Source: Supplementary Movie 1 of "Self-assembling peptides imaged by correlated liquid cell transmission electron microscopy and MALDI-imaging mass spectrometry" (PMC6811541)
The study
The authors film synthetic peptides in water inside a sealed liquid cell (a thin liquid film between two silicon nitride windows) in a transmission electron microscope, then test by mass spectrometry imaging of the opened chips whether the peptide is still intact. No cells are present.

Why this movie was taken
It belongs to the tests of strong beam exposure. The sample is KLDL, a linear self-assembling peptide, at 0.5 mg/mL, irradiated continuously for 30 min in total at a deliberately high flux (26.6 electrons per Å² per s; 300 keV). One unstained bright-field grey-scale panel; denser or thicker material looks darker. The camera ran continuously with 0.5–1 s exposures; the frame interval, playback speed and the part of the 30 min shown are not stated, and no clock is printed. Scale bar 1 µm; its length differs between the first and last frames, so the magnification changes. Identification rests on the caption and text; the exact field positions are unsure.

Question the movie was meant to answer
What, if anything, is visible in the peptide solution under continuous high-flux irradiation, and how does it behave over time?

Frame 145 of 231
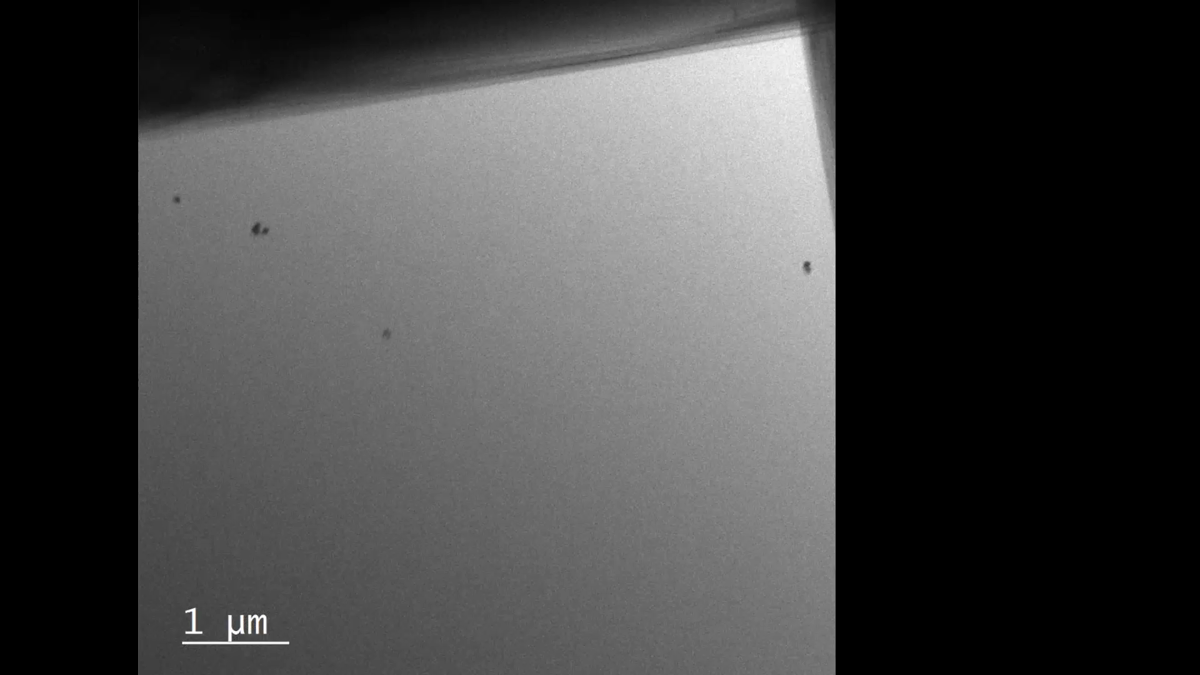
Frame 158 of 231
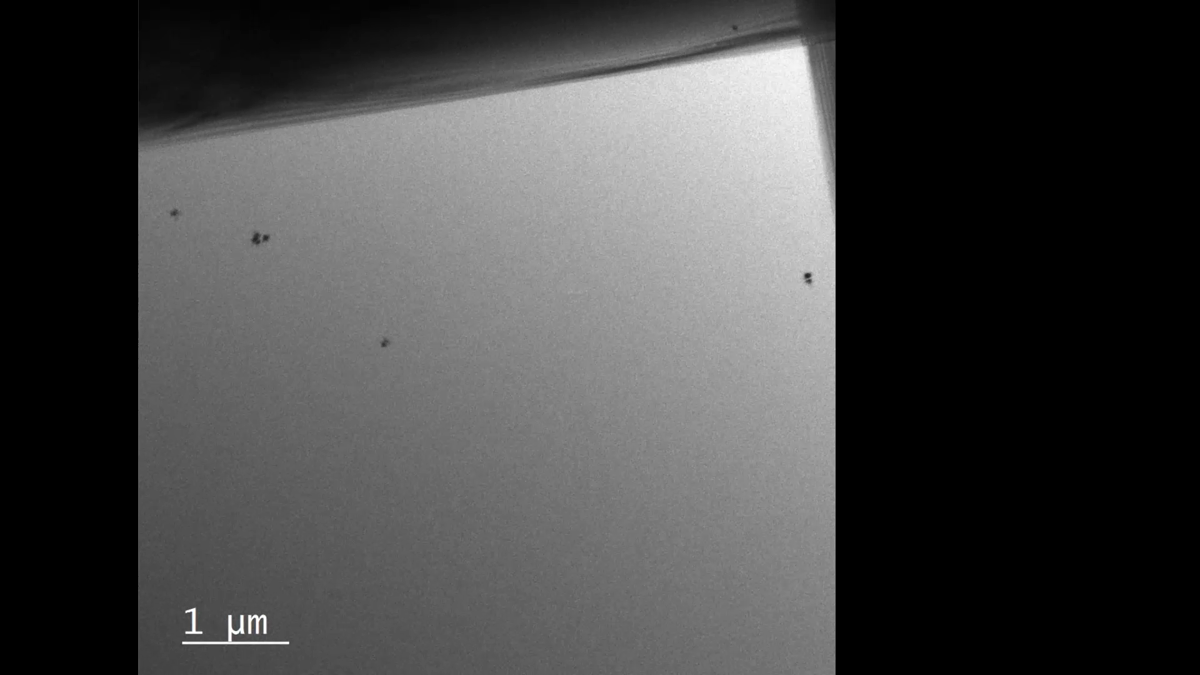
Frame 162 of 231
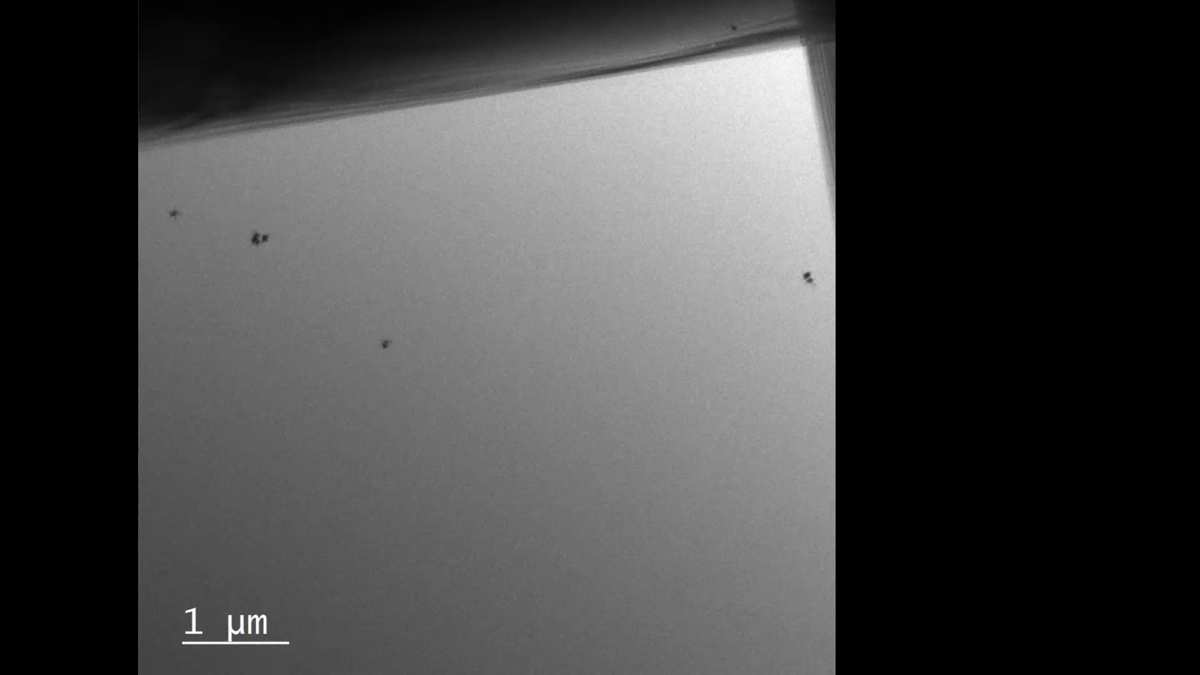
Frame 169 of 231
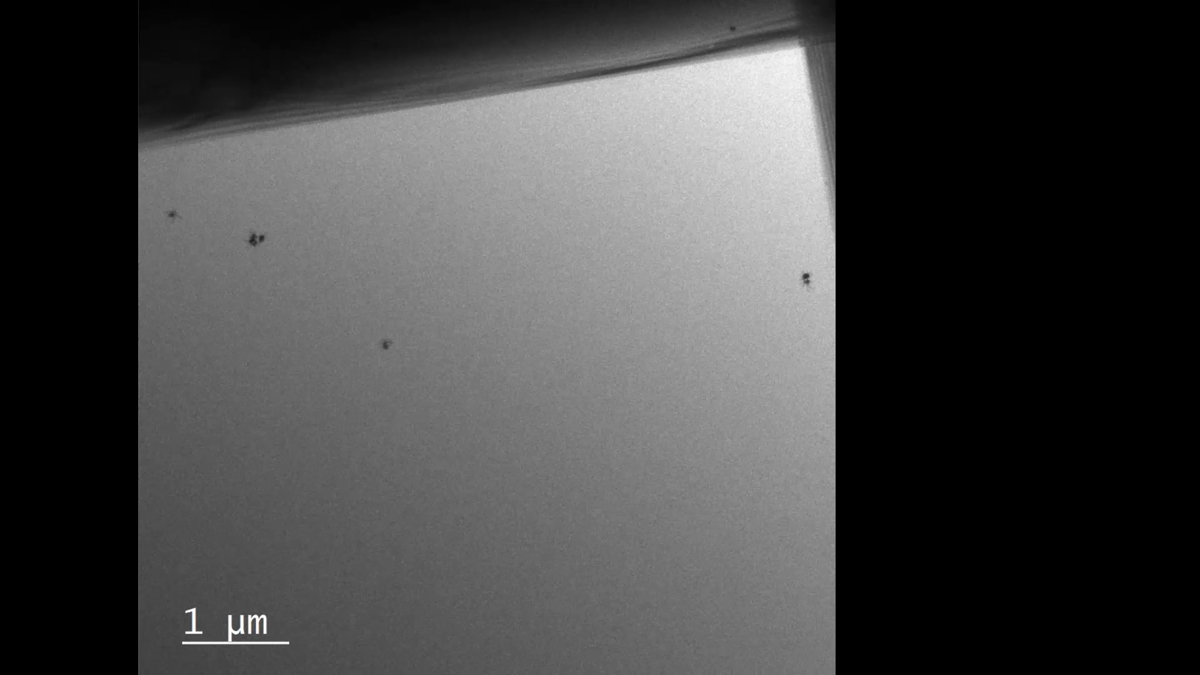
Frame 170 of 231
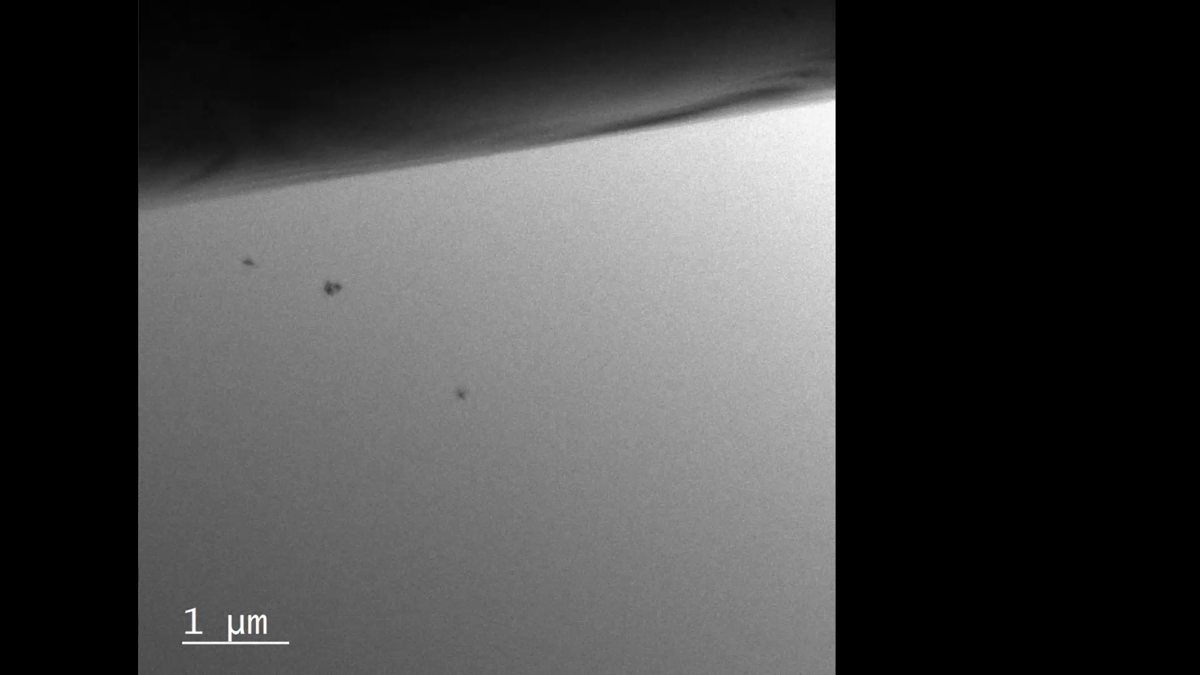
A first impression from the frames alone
The bodies may be too dark for small unstained peptide clumps. The opaque border supplies a rough internal black reference. Lobes only about 70-120 nm across look nearly as dark as its dark parts, and clearly darker than the liquid. Peptide is light-element material only modestly denser than water, so a 100 nm clump in a much thicker liquid film should give weak mass-thickness contrast at 300 keV. Strong contrast would suggest denser material such as salt, radiolytically reduced metal impurity, or peptide around a heavy core. Stretched display contrast or defocus could exaggerate the darkness, so this is an inference that needs raw counts.

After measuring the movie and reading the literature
Beam-made specks look too dark for peptide
All four dark specks measured in one corner of a peptide-filled cell look darker than my estimate for peptide clumps of equal width and height, which suggests denser material, but the grey scale is uncalibrated and nothing identifies what they are made of.

Three tests that would decide this could not be run: raw linear counts, elemental maps of the bodies, and a peptide-free control at the same flux. Two attempted controls in other movies also failed, as stated below.

What is seen is limited to one field of Supplementary Movie 1. In 13 distinct frames between 150 and 169, with the opaque border in view, 4 of 4 bodies in the clear window show core transmission of 0.25-0.52 relative to nearby liquid, with diameters of 62-86 nm. Liquid patches never fall below 0.92. The loss is net, without a bright ring, which argues against simple defocus. The first reader's wording was too strong: in frames 145-176 the cluster core (grey 40-50) matches the border's outer fringe, not its dark part (2-10). The blacker look from frame 177 comes partly from a changed display scale, since the integrated deficit jumps in one frame.

What is inferred is composition. By my estimate, peptide as tall as it is wide should transmit 0.96-0.97, or 0.81-0.86 even if every inelastic electron were lost. All four bodies are darker, including under a display gamma of 2. But this rests on assumed height. A peptide column through a 400 nm film, with total loss, could reach 0.37, and then only two of four are darker. Dense carbon under worst-case assumptions also accounts for the two single bodies.

Several measurements went against a firm conclusion. The noise analysis did not establish a linear scale. Movie 2 shows similar bodies but gave impossible values, so it repeats the look, not the number. Movie 3's faint spheres could not be separated from noise, and so do not serve as a peptide reference; its large blurred masses also look dark, 0.39-0.45.

The source paper already calls the bodies high-contrast, suspects peptide fragments, and warns of false structures. They appear only at 30 min of continuous high flux, where intact peptide is absent from the window. In what I read there is no elemental test. Beam-made solids in liquid cells are known.

My judgement: denser inorganic or metal-containing material is the leading explanation at about 40%, only slightly ahead of compacted or carbonised peptide debris at about 35%. What is left as new is the numerical doubt about the peptide assignment, for these four bodies.

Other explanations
1. Densified or carbonised peptide debris, with contrast raised by display scaling and aperture loss: about 35%. For: bodies appear only after long high flux while intact peptide disappears from the window; the worst-case carbon estimate meets two of four bodies. Against: needs worst-case assumptions; as displayed, 4 of 4 are darker than carbon of equal height and width.

2. Display artefact alone: about 12%. For: scale change proven at 176 to 177, probable in frames 1-84, linearity not established, impossible values in Movie 2. Against: border at grey 2-10 in the measured frames; gamma 2 does not bring peptide of equal height into range.

3. Silica or nitride from the window, or salt: about 13%. T=0.33 needs 230-370 nm along the beam on elastic loss. Crystal diffraction contrast untested.

4. Pure defocus contrast: unlikely; the deficit is net and without a ring.

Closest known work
PMC6811541 (opened, source) is the nearest: same bodies, already called high-contrast and possibly artefactual. Left as new: only the quantitative comparison of four bodies with a peptide scattering estimate, and the doubt this casts on the peptide-fragment assignment.
PMC5990820 (opened, passages): STEM contrast of light organics, including a simulated polymer vesicle in 0.5 um water; same principle, different mode, no beam-made particles.
PMC6223903 (opened, passages): beam deposition of Si, C and SiC in a liquid cell from added precursors; same class of beam-made solid, different chemistry.
PMC9080531, PMC6991189, PMC9443456 (not opened, abstract openings only): radiolytic precipitation or redox chemistry in liquid cells.
Search limited: eight queries of open papers.

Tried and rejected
Movie 3 small spheres as a faint-peptide control: withdrawn, dark spots no more numerous than bright noise spots; the earlier 0.86-0.89 came from a 0.9 cut-off that selects such values. Movie 2 as a quantitative repeat: withdrawn, values include -0.05. Body over the border in Movie 2 (0.25-0.5 of local border) as a test of multiplicative absorption: body moves and rotates, too noisy. Noise-against-brightness for the true zero: segments disagree. Frames 1-84 as transmission: rejected. Frame 144 against 145: 8,912 against 5,951 nm2, 144 blurred. Left body at frame 177: touches the image edge.

